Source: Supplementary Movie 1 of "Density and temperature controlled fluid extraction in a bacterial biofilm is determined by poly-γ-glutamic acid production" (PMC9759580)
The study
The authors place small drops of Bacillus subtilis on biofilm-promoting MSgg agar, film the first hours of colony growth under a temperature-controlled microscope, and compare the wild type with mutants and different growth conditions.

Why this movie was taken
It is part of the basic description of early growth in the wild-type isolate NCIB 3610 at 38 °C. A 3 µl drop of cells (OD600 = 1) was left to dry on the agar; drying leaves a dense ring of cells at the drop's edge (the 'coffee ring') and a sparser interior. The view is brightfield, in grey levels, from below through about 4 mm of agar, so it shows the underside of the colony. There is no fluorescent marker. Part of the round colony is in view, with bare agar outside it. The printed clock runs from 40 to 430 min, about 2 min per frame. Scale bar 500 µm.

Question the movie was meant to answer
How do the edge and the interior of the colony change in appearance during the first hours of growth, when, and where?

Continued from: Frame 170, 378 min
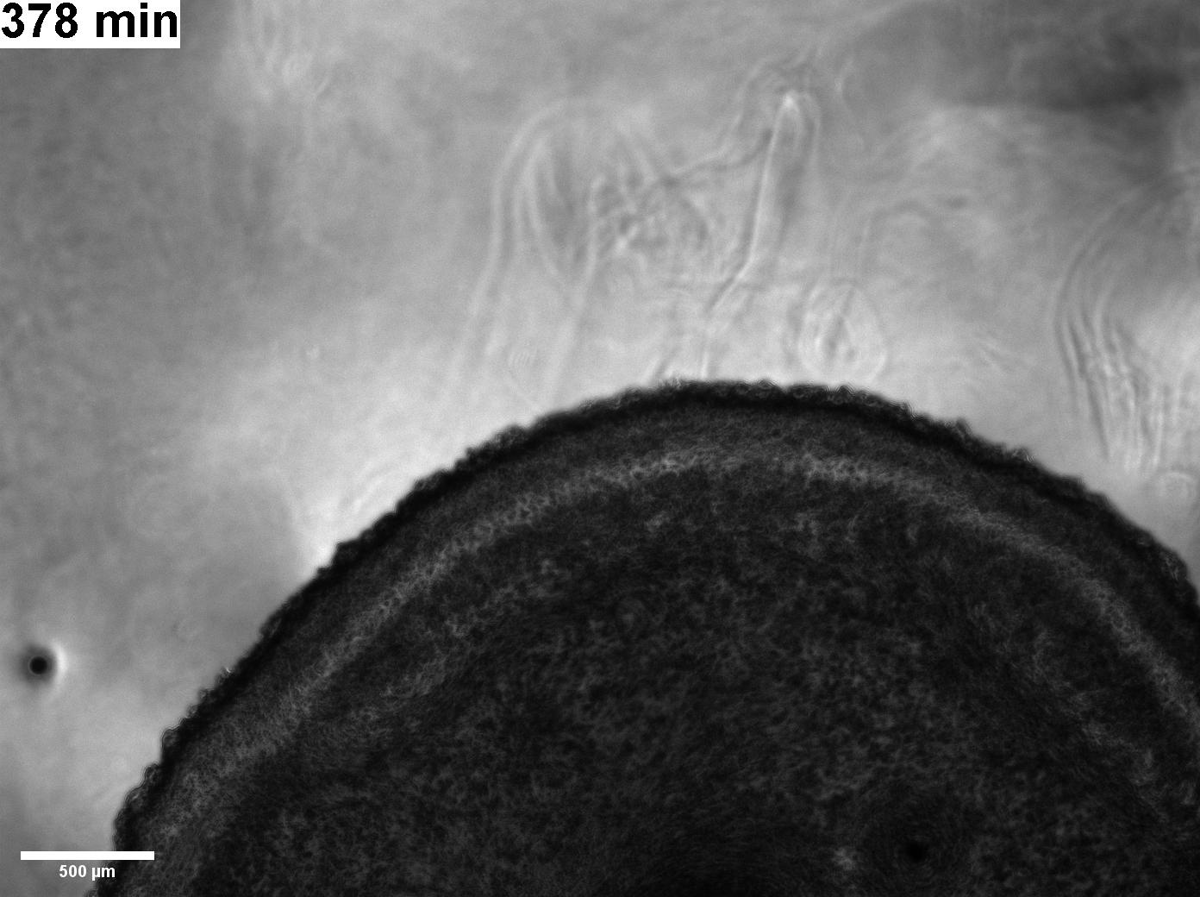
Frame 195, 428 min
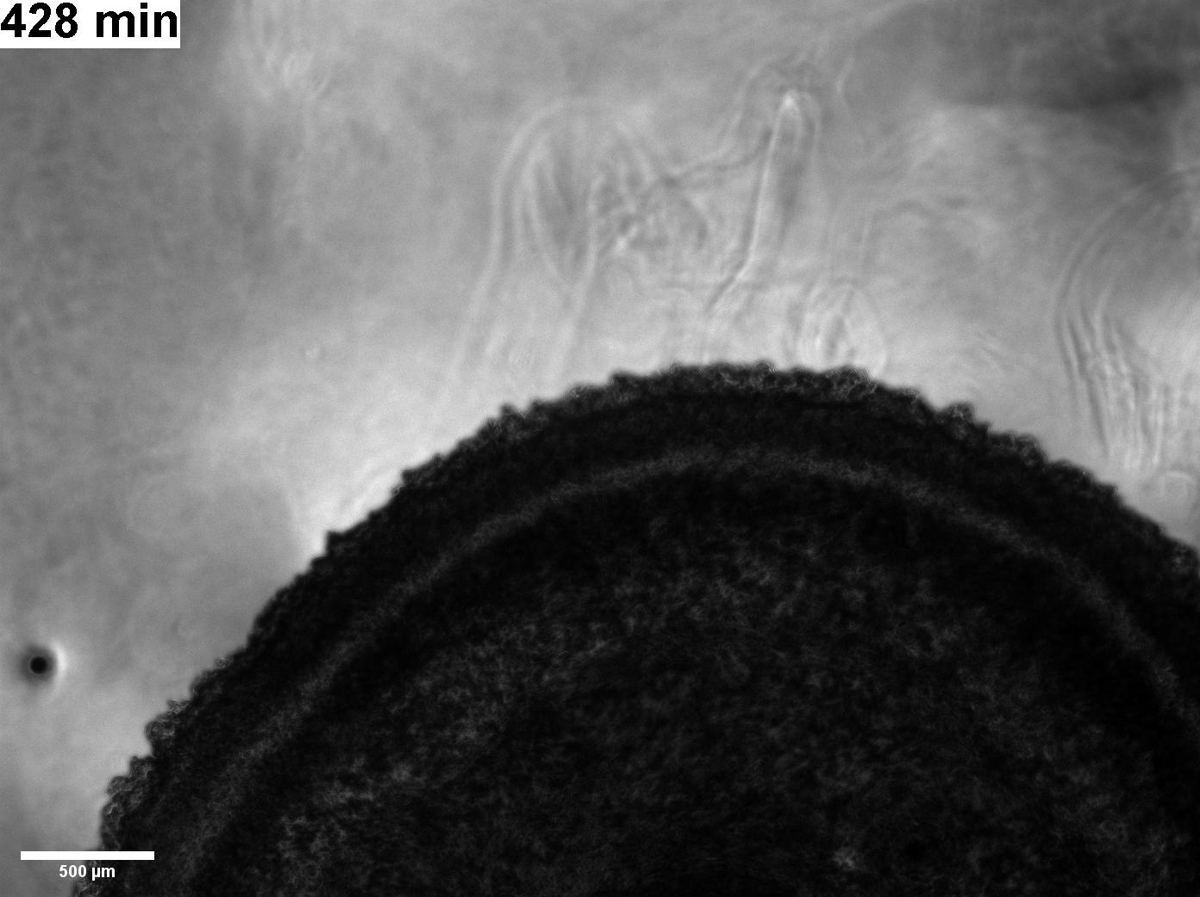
The colony is now expanding outward by growth at its edge while a zone of arrest sweeps inward behind it. The front advances about 65 µm at the crest, a steady creep of roughly 1–1.3 µm/min, and its tufts enlarge into a continuous fringe of curled lobes about 100 µm deep. The slow, all-round pace favours growth-driven buckling of probable chain bundles over free swarming, although surfactin-aided wetting could contribute; chains of the same strain later advance at about 4 µm/min (PMC9486643). Unlike the first tufts, this fringe has not been engulfed.

The pale band narrows and dims but holds its position, so the edge zone widens by adding new territory outside it rather than by overrunning the interior as before.

Inside the band, a speckled belt broadens inward. Its outer side retreats roughly 100–150 µm, mostly before 412 min, leaving a widening dark zone, while its inner limit travels some 200–300 µm, at about 5 µm/min. Texture changes most along that moving limit and steadies behind it, and a pale central spot stays put, so this is a change of state passing through the film rather than cells flowing inward. The study's own labelled version reads it as the motility arrest front; cells stopping and clumping would leave coarse, stationary speckle, though thickness changes could contribute. The whole interior keeps darkening, so it is still gaining cells or matrix.

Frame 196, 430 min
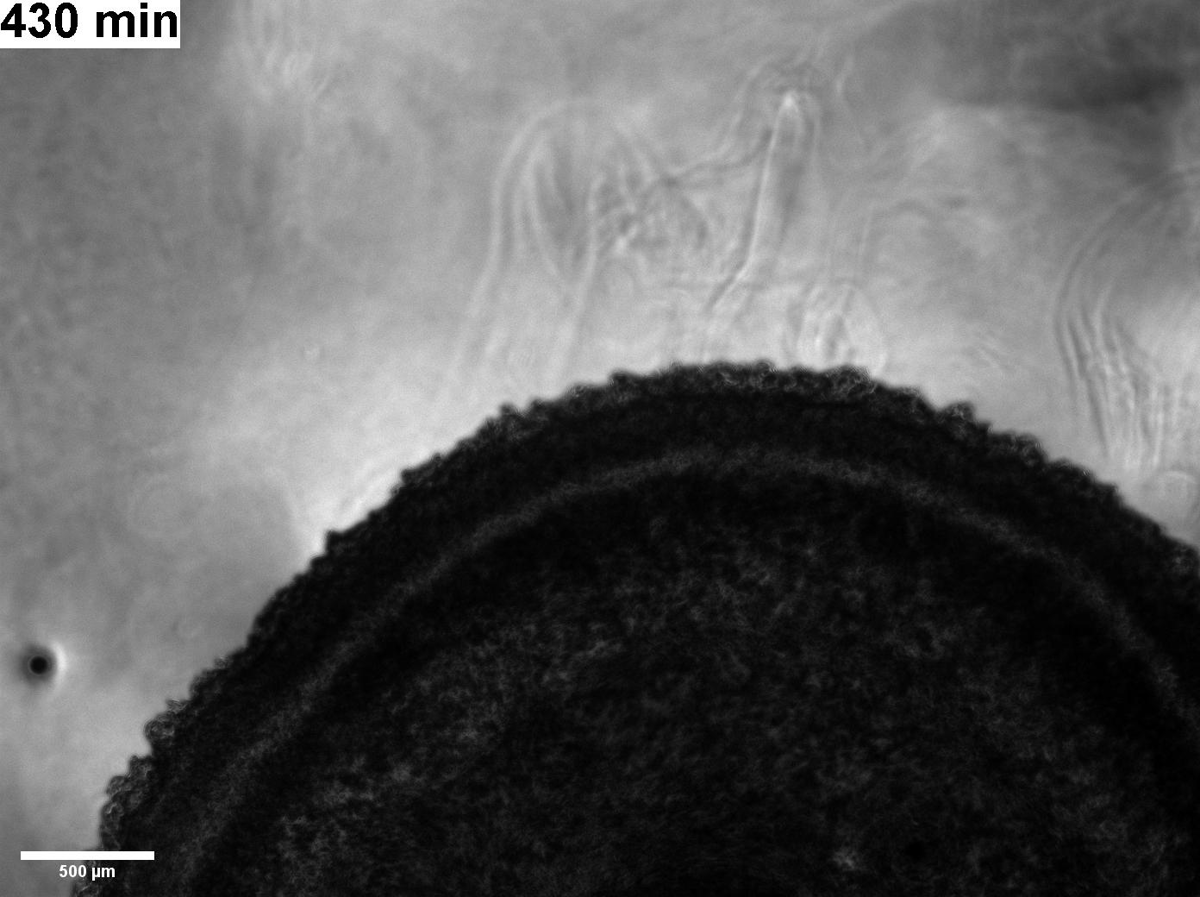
The colony does not visibly change in these last two minutes, as expected for slow growth: at the earlier 1–1.3 µm/min the front would gain only 2–3 µm, too little to see here. The curled lobes, the pale band and the interior mottles all keep their shapes and places. The film nowhere shows the rapid replacement of grain that marked the rim at about 260–340 min, which fits a colony that has largely come to rest at this scale, although single motile cells would go unseen.

The movie therefore ends with a colony still divided into an edge and an interior, but not along its original boundary. The patchy interior closed first; the rim then became a wet, probably motile band that overran inner film until the thickening interior met it; stillness then spread inward from the edge while a second burst of edge growth built the present fringe on fresh agar. Growth and buckling of chained cells remain the likeliest drivers at the front. Matrix and surfactin probably contribute, but brightfield cannot show either, and the film is now so dark that further thickening would be hard to detect.

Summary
In a *B. subtilis* biofilm, dividing rods stay joined in chains, swim or secrete matrix, and spread as growth pressure, fluid and surfactin allow (known from other work). This drop began as a narrow packed rim around a patchy interior (40 min). The interior closed into a nearly continuous fine layer by about 140–164 min. The rim darkened and its front turned bumpy from about 124–132 min, then grew curled tufts and a glossy, lens-like crest by 190 min. The rim next spread inward over the interior film at about 2.5–3 µm/min, widening from about 170 to 450 µm between 190 and 290 min, while the tufts were engulfed and the front slowed to about 0.3 µm/min. From about 260 to 340 min its fine grain changed between frames far faster than the interior's, as expected of moving cells. Its inner margin disappeared by about 322 min as the interior darkened. By about 370 min the rim was still, and a change of texture swept inward at about 5 µm/min. From about 352 min the front roughened again and built a lobed fringe, advancing about 1–1.3 µm/min. Overall the crest moved out about 250 µm. The study's own labelled version of this recording reads these stages as fluid entry, a motile region and a motility arrest front. Growth and buckling of chain bundles are probable drivers at the front; single cells, matrix and surfactin were not visible.

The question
The edge and interior change at different times and in different ways. The interior evens out first (40 to 140 min), coarsens into patches bordered by pale ridges (290 min), then turns uniformly dark and grainy (378 min). The edge goes from a smooth ring (40 min) to a dark, bumpy ridge (140 min), a broad, smooth, probably fluid and motile band with a nearly stalled front (290 min), and finally a still zone with an advancing curled fringe (378 and 430 min). The movie answers clearly for appearance, timing and place in this one colony and sector. It answers only partly for mechanism, because darkness does not measure cell number, fluid or matrix, and frames 2 min apart show only that rim texture is replaced, not how cells move.

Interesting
1. The front advances in two bursts (about 0.8 µm/min at 140–190 min and 1–1.3 µm/min after 350 min), and the slow phase between them coincides with the wet, probably motile rim. Chain-driven spreading and motility may alternate. The sequence is clear here; its cause is a guess. Test: film replicate colonies with motility and matrix reporters, and compare chaining and *hag* mutants.

2. The rim spreads inward with a smooth, lobed margin and a crest that stays mid-band, then stops as the interior darkens. This fits water drawn osmotically into the dense ring, flooding thinner film until the interior thickens to meet it. I am fairly confident of the fluid, less of its source. Test: measure height profiles over time in wild type, *srfAA* and *eps tasA* mutants, and on agar of different dryness.

3. Stillness starts at the edge and moves inward from about 350–370 min, leaving coarse, stationary speckle. A travelling signal, such as nutrient or oxygen depletion, or matrix production that disables flagella through EpsE (PMC3000366), could set it; the cause is a guess. The late pale band, about 120–130 µm inside the original edge, lies inward of the original ring, so it is probably not a direct imprint of the coffee ring. Test: map cell speed in real time along a radius, in wild type and an *epsE* clutch mutant.

